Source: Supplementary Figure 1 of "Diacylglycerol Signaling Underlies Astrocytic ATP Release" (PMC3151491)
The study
The author cultures cortical astrocytes from neonatal C57/Bl6 mice and uses live calcium imaging, drugs and other assays to ask how the diacylglycerol (DAG) arm of Gq-coupled receptor signalling relates to the release of transmitters from astrocytes.

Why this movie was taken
It is part of the basic description of how astrocytes behave before and during exposure to OAG, a cell-permeable DAG analogue. Confluent cells on a coverslip are loaded with the calcium indicator Fluo-4 (green, brighter when calcium rises) and filmed by epifluorescence under continuous perfusion of warmed saline (33°C). The film begins in saline alone; a green box is said to mark OAG application. Single panel. Frames in the study's time series were about 5 s apart, but the interval for this file is not stated. The OAG dose here is also not stated (30 or 100 µM were used in the study). No scale bar or clock is given.

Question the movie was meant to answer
Does the calcium signal of the astrocytes differ between saline and OAG, and if so in which cells, when, and with what pattern across the field?

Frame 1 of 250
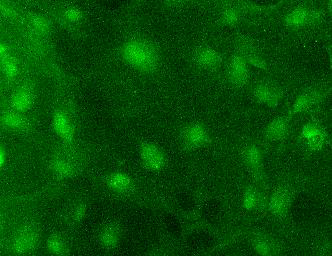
These cortical astrocytes form a confluent, flat sheet, in which cultured cells are typically coupled by gap junctions and also signal to each other with released ATP. When transmitter binds a Gq-coupled receptor, phospholipase C splits the membrane lipid PIP2 into IP3, which releases calcium from the endoplasmic reticulum, and DAG, which stays in the membrane, where it activates protein kinase C and, in many cells, opens calcium-permeable TRPC channels. OAG mimics DAG without receptor activation or direct IP3 production, so it asks whether this arm alone can move calcium, perhaps by entry through channels, with store release possibly following.

The astrocytes are still in saline, with no application box showing, and most appear to be near resting calcium. Fluo-4 glows moderately over the rounded cell centres, where the cell is thickest around the nucleus, and only faintly in the thin lamellae that fill the spaces between them. A few cells are brighter than their neighbours, but Fluo-4 is not ratiometric, so dye loading or thickness could explain this as well as higher calcium. One frame cannot show whether any cell is oscillating spontaneously; each cell's own later changes will be the real test.

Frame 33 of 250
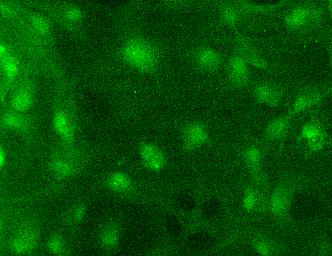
The astrocytes are holding calcium near a steady resting level in saline: no application box has appeared, and nearly every cell body keeps its Fluo-4 brightness from the first frame, with no wave crossing the sheet. At rest, pumps in the plasma membrane and endoplasmic reticulum balance slow leak and entry. Because most of the brighter somata noted earlier neither decay nor oscillate, their brightness is more likely due to dye loading or thickness than to a passing calcium transient.

One clear exception is an astrocyte at the very edge of the field, among the packed somata on the side far from the dark gaps. Over the last four frames or so its soma rises by about 14%, along with the cell margin just below it, well above the frame-to-frame noise. A soma further in from it had a weaker, brief rise earlier (around frames 12-18). Small spontaneous rises confined to single cells are common in cultured astrocytes, probably from IP3-driven store release, and here they occur without OAG.

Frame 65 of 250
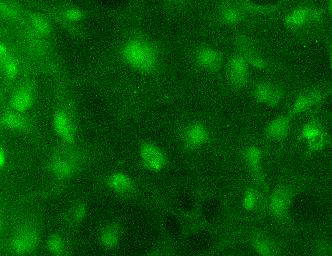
The astrocytes stay near resting calcium in saline, with only small, slow transients in a few cells. There is still no application box, most somata and lamellae stay within frame-to-frame noise, and no wave passes across the sheet, so steady perfusion alone is not driving strong activity.

The edge astrocyte flagged earlier did not build into a larger response. It stays raised for about a dozen frames and is back at its resting level by about frame 46. As it fades, a patch of thin lamella further along the same edge rises by about a quarter, peaking near frame 41, while the rounded soma between the two stays level; a cell at the upper corner and one in the crowded group later show slow rises of about 10%. The staggered timing could mean weak coupling or independent spontaneous release, probably brief IP3-receptor activity cleared by SERCA and plasma-membrane pumps. The level soma between them argues against simple cell-to-cell spread. This stretch gives a baseline for judging OAG: not silent, but low in amplitude.

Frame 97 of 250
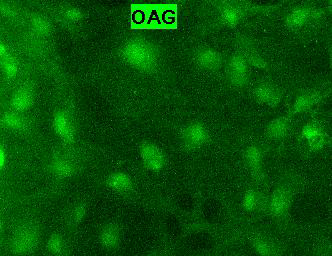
The astrocytes have now entered OAG, and the first strong individual responses are starting while most of the sheet still rests. The application box appears at frame 80; it is missing for the single frame 92 and then returns, so it probably flickers rather than marking a washout. For the first several frames after the label, nearly all somata and lamellae keep their baseline Fluo-4 signal, with no synchronous jump.

The responses then arrive one place at a time. A small region at the edge of the field beyond the crowded group flares at frame 88. At frame 93 the thin lamella of a slender cell low in the field lights along a curved rim, and one frame later the signal has passed into the rest of the sheet and weakened. A soma at the upper edge, above the crowded side, jumps by about 70% within one frame at 95, and a cell at the opposite edge rises at 94-96. Each fades within a few frames.

This delay of about 8 to 15 frames argues against immediate, large calcium entry in every cell. OAG must wash into the chamber and partition into membranes, and any small entry may need time to trigger store release. These jumps are far larger than the saline transients, which favours an OAG effect, although spontaneous activity could still contribute.

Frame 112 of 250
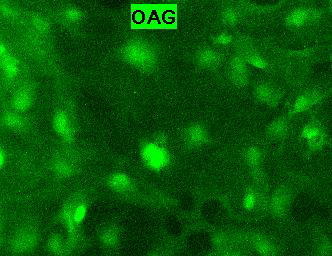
The astrocytes are now responding strongly to OAG, in a burst in which many cells fire within a few frames of one another. A soma at the lower corner on the crowded side flares with its lamella; an upper cluster on that side lights up at 100-101, together with a slender central-lower cell and a second sheet beside it. The edge astrocyte that had a small transient in saline rises at 102-103, and its upper neighbours follow by 106. A thin sheet between the central cells and the large upper soma carries a brief wave from a single patch at 103-106, and a cell bordering the dark gaps lights first in its lamella, then in its soma. Cells at the other lower corner and in the crowded group follow, and by the end a central astrocyte and the slender one below it have jumped from baseline. The timing is staggered and quiet cells lie between many responders, so no single wave crosses the field.

One astrocyte beside the central cells fires twice: the second time its process toward the dark gaps brightens one frame before its soma (110-111), suggesting that the thin compartment can lead. Abrupt, cell-wide spikes suggest regenerative release, but in cultured mouse striatal astrocytes OAG responses needed external calcium and survived store depletion (PMC4217743), so entry may be the larger part; Fluo-4 cannot separate them. One small cell in the crowded group brightens, dims and brightens again, hinting at oscillation.

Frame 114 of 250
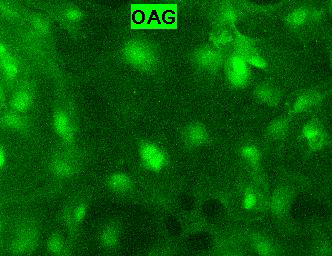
A cluster of astrocytes toward the upper edge has fired again under OAG, in a visible order. A small ruffled patch and a slim soma already brighten at frame 112; one frame later the cluster's main soma flares, together with the thin lamella and tapering process above it. The main soma had not taken part when this cluster first fired a dozen frames earlier, so this time the activity has recruited it. The pieces may belong to one spread-out cell or to close neighbours recruited through gap junctions or ATP. The patch is already dimming while the main soma stays high, and the next cells out remain quiet, so any coupling here is local.

One frame later, a separate astrocyte beyond quiet cells brightens, continuing the scattered pattern.

The earlier pair is recovering at different rates: the slender cell has lost most of its signal, while the central one has only begun to fall. This probably reflects differences in SERCA and plasma-membrane pumping or in continuing calcium entry. The fast rise and slower fall fit regenerative release followed by clearance.

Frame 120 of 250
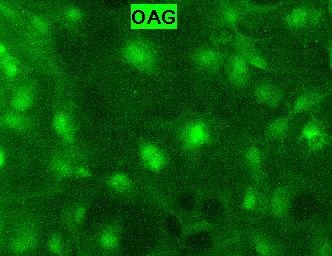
OAG-exposed astrocytes are now firing repeatedly. The central astrocyte, still recovering from its earlier spike, flares again before reaching baseline, and a thin process running toward the dark gaps brightens with its soma. The process fades from the soma end while a patch by the gaps stays raised, perhaps from outward spread or slower clearance there. This suggests oscillation: pumps partly refill the stores, IP3 receptors recover from inactivation, and release resumes, perhaps sustained by calcium entry.

One frame before that second spike, its near neighbour jumps from baseline out into its lamella, dips, peaks again just after, then declines. This close alternation could reflect gap-junction or ATP coupling, but the central cell's first spike drew no prompt reply, so chance remains possible.

In the upper cluster, the slim soma peaks after the main soma has faded, so these are probably separately timed cells. By the end, two more distant cells brighten while much of the sheet stays quiet: still no field-wide wave.

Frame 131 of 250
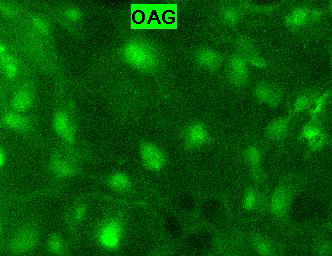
A larger calcium wave now crosses the thin sheet between the central cells and the large soma above them. A round patch lights up alone at frame 124. One frame later it has given way to a band reaching toward the soma, and at 127 the far, sharply bounded edge of the sheet lights up strongly while the zone between is dimmer; by 128 the whole sheet glows, then fades, while the soma rises only modestly. The patch lies more than a soma's width from where the smaller wave began at frame 103. Local release recruiting neighbouring IP3 receptors would fit, perhaps seeded by calcium entry, but the separate flare at the far edge suggests more than one release site, and overlapping thin cells could contribute.

The patch appears as one central astrocyte, dimmed since its last peak, spikes again and recovers over several frames. That strengthens the case for oscillation; coupling between the two is possible but unproven.

Elsewhere, a lower soma spikes at 121 and again, more strongly, at 131, when its flat lamella lights with it. A cell beside the dark gaps flares early and declines, and a thin process in the crowded group brightens by the end. Signalling remains scattered, without a field-wide wave.

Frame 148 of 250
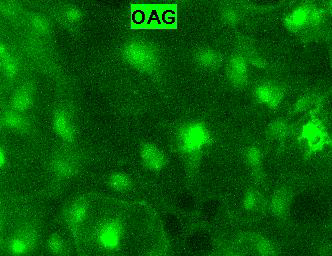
Individual OAG-exposed astrocytes are now showing different calcium patterns. The lower soma that was raised falls close to baseline within three frames, spikes briefly at 136, then jumps at 138 and stays high to the end, while its flat lamella glows out to a curved rim. The thin process noted beside it earlier is therefore probably this cell's margin. Such a plateau suggests that calcium entry, store-operated or DAG-gated, balances the pumps, although repeated release could look similar and the signal is at the display ceiling.

One central astrocyte instead spikes during the same rise and recovers within about nine frames. Its neighbour starts rising only as it recovers, peaking at 148 with signal in a process below. This lag argues against fast coupling, though slow messenger spread remains possible.

On the side opposite the crowded group, a curved band brightens at 135-137, a column of cells above it follows, and a flat corner astrocyte flares at 143 across its whole lamella. In that frame the main soma of the upper cluster fires again, now almost alone. As it falls, an upper-edge cell, the ruffled cell of the crowded group and a nearby soma fire in turn at 146-148. This may be local recruitment, but quiet cells persist and no wave crosses the field.

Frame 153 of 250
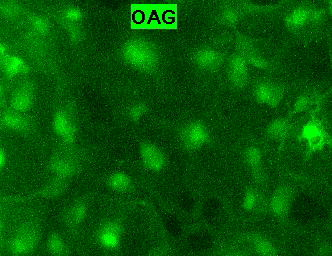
Calcium is being cleared from the astrocytes that were high while others start to rise, so OAG sustains asynchronous activity. The strongly spiking central astrocyte loses most of its Fluo-4 signal over about four frames, and its process fades with it. The lower soma also declines, and its lamella dims out to the curved rim, so its plateau is weakening: pumps now outpace whatever entry or repeated release sustained it. The ruffled cell of the crowded group, by contrast, stays high with little decline.

As these fall, a soma in the upper cluster rises within one frame and is already waning by the end. On the side far from the dark gaps, a curved thin process brightens and stays raised, and in the last frame a small spot flares beside the edge astrocyte that had a transient in saline.

Also in the last frame, a small patch lights up alone in the sheet between the central cells and the large soma above. It lies near where the small wave of frame 103 began, but well over a soma's width from the patch that started the larger wave at 124. If one cell fills this sheet, it may have more than one site that readily starts release, perhaps rich in IP3 receptors or near calcium entry. No wave has followed yet.

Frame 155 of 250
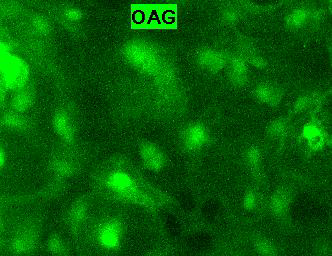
The thin sheet below the large soma carries another wave, from a different starting place than the large wave at 124. The patch that lit up alone gives way within one frame to a faint glow around it and a brighter spot further along; one frame later a broad band fills the region that carried the large wave and joins the large soma, which brightens a little. The patch lies near the start of the smaller wave of frame 103, so the sheet probably has at least two excitable regions, and activity in one can be followed by the other. They could be two release sites in one cell or two overlapping cells that recruit one another. The central astrocyte nearest this patch spikes again as the glow spreads, the second time such a pairing has occurred.

Another astrocyte beside the central cells appears to fire inward. A spot on its process near the soma lights up first, and one frame later the process and soma flare with the lamella, repeating the order seen in this cell at 110-111. Calcium-induced release along the process could carry the signal, although separate release sites firing in turn are possible.

The edge astrocyte flares much further, to the display ceiling, and stays high; the lower soma rebounds from its decline. Quiet cells still separate many responders, so OAG-period activity remains asynchronous.

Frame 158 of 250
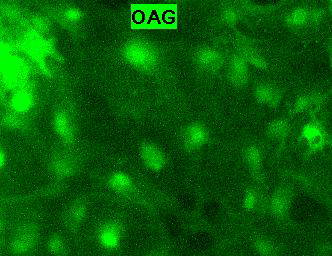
Calcium activity now appears to be spreading locally around the edge astrocyte, which stays intensely raised. The rounded soma beside it climbs over three frames, from dim to strongly bright. Then a neighbour on its other side flares within one frame, out into pointed processes, after only a faint glow there one frame earlier. The sharp outlines argue against mere glare from the edge cell. This order, first cell then adjacent cells after a lag, fits recruitment by IP3 through gap junctions or by released ATP, although shared OAG exposure could produce similar timing. The lag of three to four frames is long: mechanically evoked waves between cultured astrocytes travel at about 9 to 23 µm per second (PMC5640625), so at frames several seconds apart a fast wave would reach a neighbour within a frame or two. The elongated soma next along stays at its earlier level, so any spread is still local.

In the large flat sheet, the wave is ending: the lamellar band clears while the large soma becomes moderately brighter, suggesting that the signal reached the soma after the lamella. The cell beside the central astrocytes also recovers, its process fading almost to background before its soma, probably because thin compartments clear calcium faster.

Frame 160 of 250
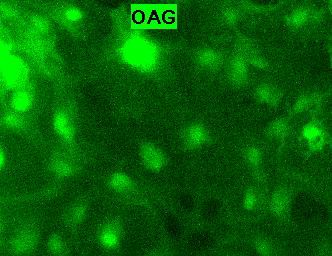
The large soma above the central cells now fires a full calcium spike of its own. A patch on its upper side, away from the lamella that carried the earlier waves, brightens first while the soma changes little; one frame later the soma flares intensely and a thin sheet above it glows. This suggests release starting in the upper process and recruiting IP3 receptors through the soma. The lamella below shows no new wave, perhaps because its receptors are still inactivated or its stores depleted. Alternatively, it belongs to an overlapping cell, so the assignment of lamella and soma to one astrocyte, and the suggestion that the wave ran into the soma, are now less secure.

Near the edge astrocyte, which remains high, the neighbour with pointed processes loses much of its signal over these two frames and the rounded soma begins to dim, but activity moves on to other cells. A soma at the upper edge beyond the pointed cell flares, the elongated soma next along the edge rises by about a tenth, and a soma further in begins to brighten. These later, weaker steps suggest that the local recruitment is continuing outward, although each cell is also exposed to OAG.

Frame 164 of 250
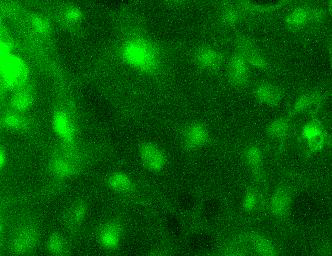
Clearance now dominates in the strongest responders while a weaker response is still growing among their neighbours. The large soma above the central cells loses Fluo-4 signal over the interval, a much slower fall than its one-frame rise, as expected when SERCA and plasma-membrane pumps remove calcium after rapid release. The lamella below it shows no clear wave, so this spike did not visibly invade it. Near the edge astrocyte, which stays intensely high, the rounded soma, the pointed neighbour and the upper-edge soma recover, while the elongated soma holds its small rise.

Further in from the edge, a soma that began to brighten earlier climbs to a peak of about 30% above rest at 163-164, and the dim cell below it brightens after it. This slow, stepwise rise away from the edge cell fits continuing local recruitment by IP3 or ATP, unlike the abrupt spikes elsewhere; a shared OAG effect could look the same.

By the end, a flat astrocyte beside the dark gaps at the lower margin begins to light up, its lamella glowing next to a slightly brighter soma.

The application box is absent for all four frames, longer than the earlier one-frame gaps. This may mark washout, though it could reappear; membrane-held OAG would probably act for some time afterwards.

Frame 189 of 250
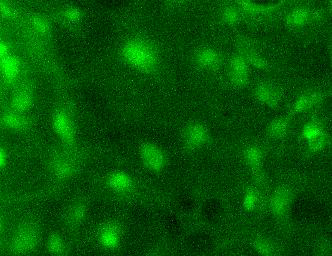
The astrocyte sheet is quietening, with clearance now outpacing new calcium release. The edge astrocyte stays at the display ceiling until about frame 181, then its signal shrinks back toward the soma, though saturation may hide an earlier start. So long a plateau, unlike the brief spikes elsewhere, suggests prolonged calcium entry or repeated release that has finally fallen below pump capacity. The inner soma and the dim cell below it, which had responded last, return toward rest, and the rounded and elongated neighbours stay low, so the edge cell's high calcium recruits no visible second response.

The large soma above the central cells fades slowly, and the flat astrocyte at the lower margin loses its lamellar glow within about eight frames. One small soma low in the crowded group still jumps at 173, holds for about six frames and is nearly recovered fifteen frames after its rise, without a clear response next door.

Not every cell recovers. The lower soma remains well over half again above its saline level, and the soma beside the central cells, after its spike, creeps upward over about twenty frames. Slow calcium entry or weakened pumping could hold them up.

The application box stays absent, strengthening the washout reading. Falling OAG probably contributes to the quiet, but store depletion or PKC-mediated desensitisation could also do so.

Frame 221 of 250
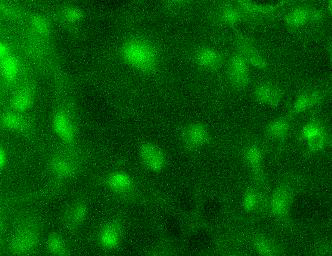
Most astrocytes are now near resting calcium with only isolated activity, but a few have settled at a raised level. Somata such as the two central cells that fired repeatedly hold close to their saline brightness. The long-active edge astrocyte, the soma beside the central cells and the lower soma do not: the lower soma is still well over half again as bright as in saline and is falling only slowly. Because the cells keep their place and focus, this probably reflects a lasting rise in calcium, with entry still balanced against the pumps at a higher set point, although dye redistribution could contribute.

Two thin cells still respond without the label. The flat astrocyte at the lower margin, beside the dark gaps, glows out to its curved rim from about 192 and fades by about 214 while its soma changes less, probably limited release in the thin sheet. A cell at the upper edge, between the large upper soma and the upper cluster, then lights up at 207-209 to well over half above rest and spreads a fading lamella toward the large soma over several frames.

With the application box still absent, the quiet fits OAG leaving the membranes, although depleted stores or desensitised signalling could also contribute.

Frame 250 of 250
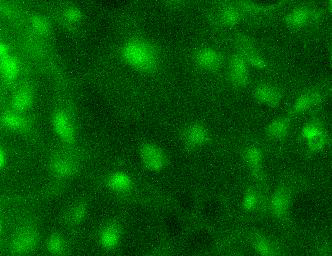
Most astrocytes have settled near resting calcium, with leak and entry again balanced by the pumps, but the sheet has not fully returned to its saline state. The two central cells that oscillated hold their level to the end. The lower soma stays about half again above its saline brightness, still declining slowly, and the edge astrocyte and the soma beside the central cells remain about a fifth above theirs, so their brightness is not dye loading alone. No abrupt flare or wave is visible, but slow change continues: the elongated soma near the edge astrocyte climbs by about 15% between about 227 and 241 and then eases, and the upper cluster glows weakly over the same period.

Across the movie, the sheet shows only small transients in saline, fires strongly but asynchronously under OAG with cell-specific spikes, repeats and plateaus, and quietens after the application box disappears. That fits a DAG-like signal raising each cell's excitability rather than driving one shared wave. It does not separate channel entry from store release, and without a second application, washout cannot be distinguished from store depletion or desensitisation.

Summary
Astrocytes hold calcium low by balancing leak and entry against SERCA and plasma-membrane pumps. OAG mimics DAG and is expected to act through targets such as PKC or TRPC channels without directly making IP3.

In saline (frames 1-79) the sheet stayed near rest, apart from a few small, slow transients, clearest in an edge astrocyte at 30-45. The OAG label ran from frame 80 to 160, missing only at 92, 100 and 142. Strong responses began at 88-95, and a burst of many cells followed at 99-106. Somata flared abruptly and recovered more slowly, as expected if regenerative release is followed by clearance. Central astrocytes fired repeatedly (112-155), a lower cell held a plateau from 138, and brief waves crossed a thin sheet (103-106, 124-129, 153-157). The edge cell rose at 153-154 and stayed high until about 181, while neighbours fired in turn (156-164). After the label, most cells returned near rest, with a few late responses (about 173, 192-213, 207), and some stayed raised to the end. At 5 s per frame, which is unconfirmed for this file, the movie would last about 21 minutes and the labelled period nearly 7.

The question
Largely answered for this field. The calcium signal does differ: of 37 somata measured, none rose more than 20% above its saline level before the label, and 34 did so while it was shown. Nearly every cell therefore responds at least once, across the whole field, but at different times: no field-wide wave appears, and spread is at most local. Delay from the label to the first large jumps is about 8-15 frames. Activity falls after the label disappears, yet the lower soma ends about half above its saline level and the edge astrocyte and one cell beside the central pair about a fifth above. The timing favours an OAG effect, but one field, without a vehicle control or second application, cannot exclude rising spontaneous activity or separate washout from store depletion or desensitisation. Nor does Fluo-4 distinguish entry from release. In cultured mouse striatal astrocytes, OAG responses needed external calcium, survived store depletion and were blocked by a TRPC3 inhibitor (PMC4217743), which makes entry a strong candidate here too.

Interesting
First, thin parts of cells often lead. Waves in the sheet below the large upper soma start from small patches in at least two places (103 and 153 close together, 124 well over a soma's width away), and one cell's process brightens a frame before its soma twice (110, 154). Thin compartments may hold sensitive release sites or entry channels. Confidence is moderate, because overlapping cells could mislead. Faster imaging with a membrane label and ER-calcium sensor, plus IP3-receptor block, would test this.

Second, the edge astrocyte stays high while neighbours fire once, stepwise, over about ten frames (156-164), then recover despite the continuing source. Gap-junction or ATP recruitment followed by refractoriness could explain it, though the lag is long beside evoked astrocyte waves (9-23 µm per second, PMC5640625). Confidence is low to moderate, since all cells share OAG. Uncaging IP3 in one cell, with gap-junction or P2-receptor blockers, would test it.

Third, neighbouring cells differ between single spikes, repeats and plateaus under the same OAG, and a few stay raised long after the label has gone. Differences in channels, PKC, stores or pumps could cause this. The variety is clear, its cause a guess. Repeating OAG in the same cells, with calcium-free saline, SERCA block and PKC inhibition, would show whether response types are stable and what sustains them.

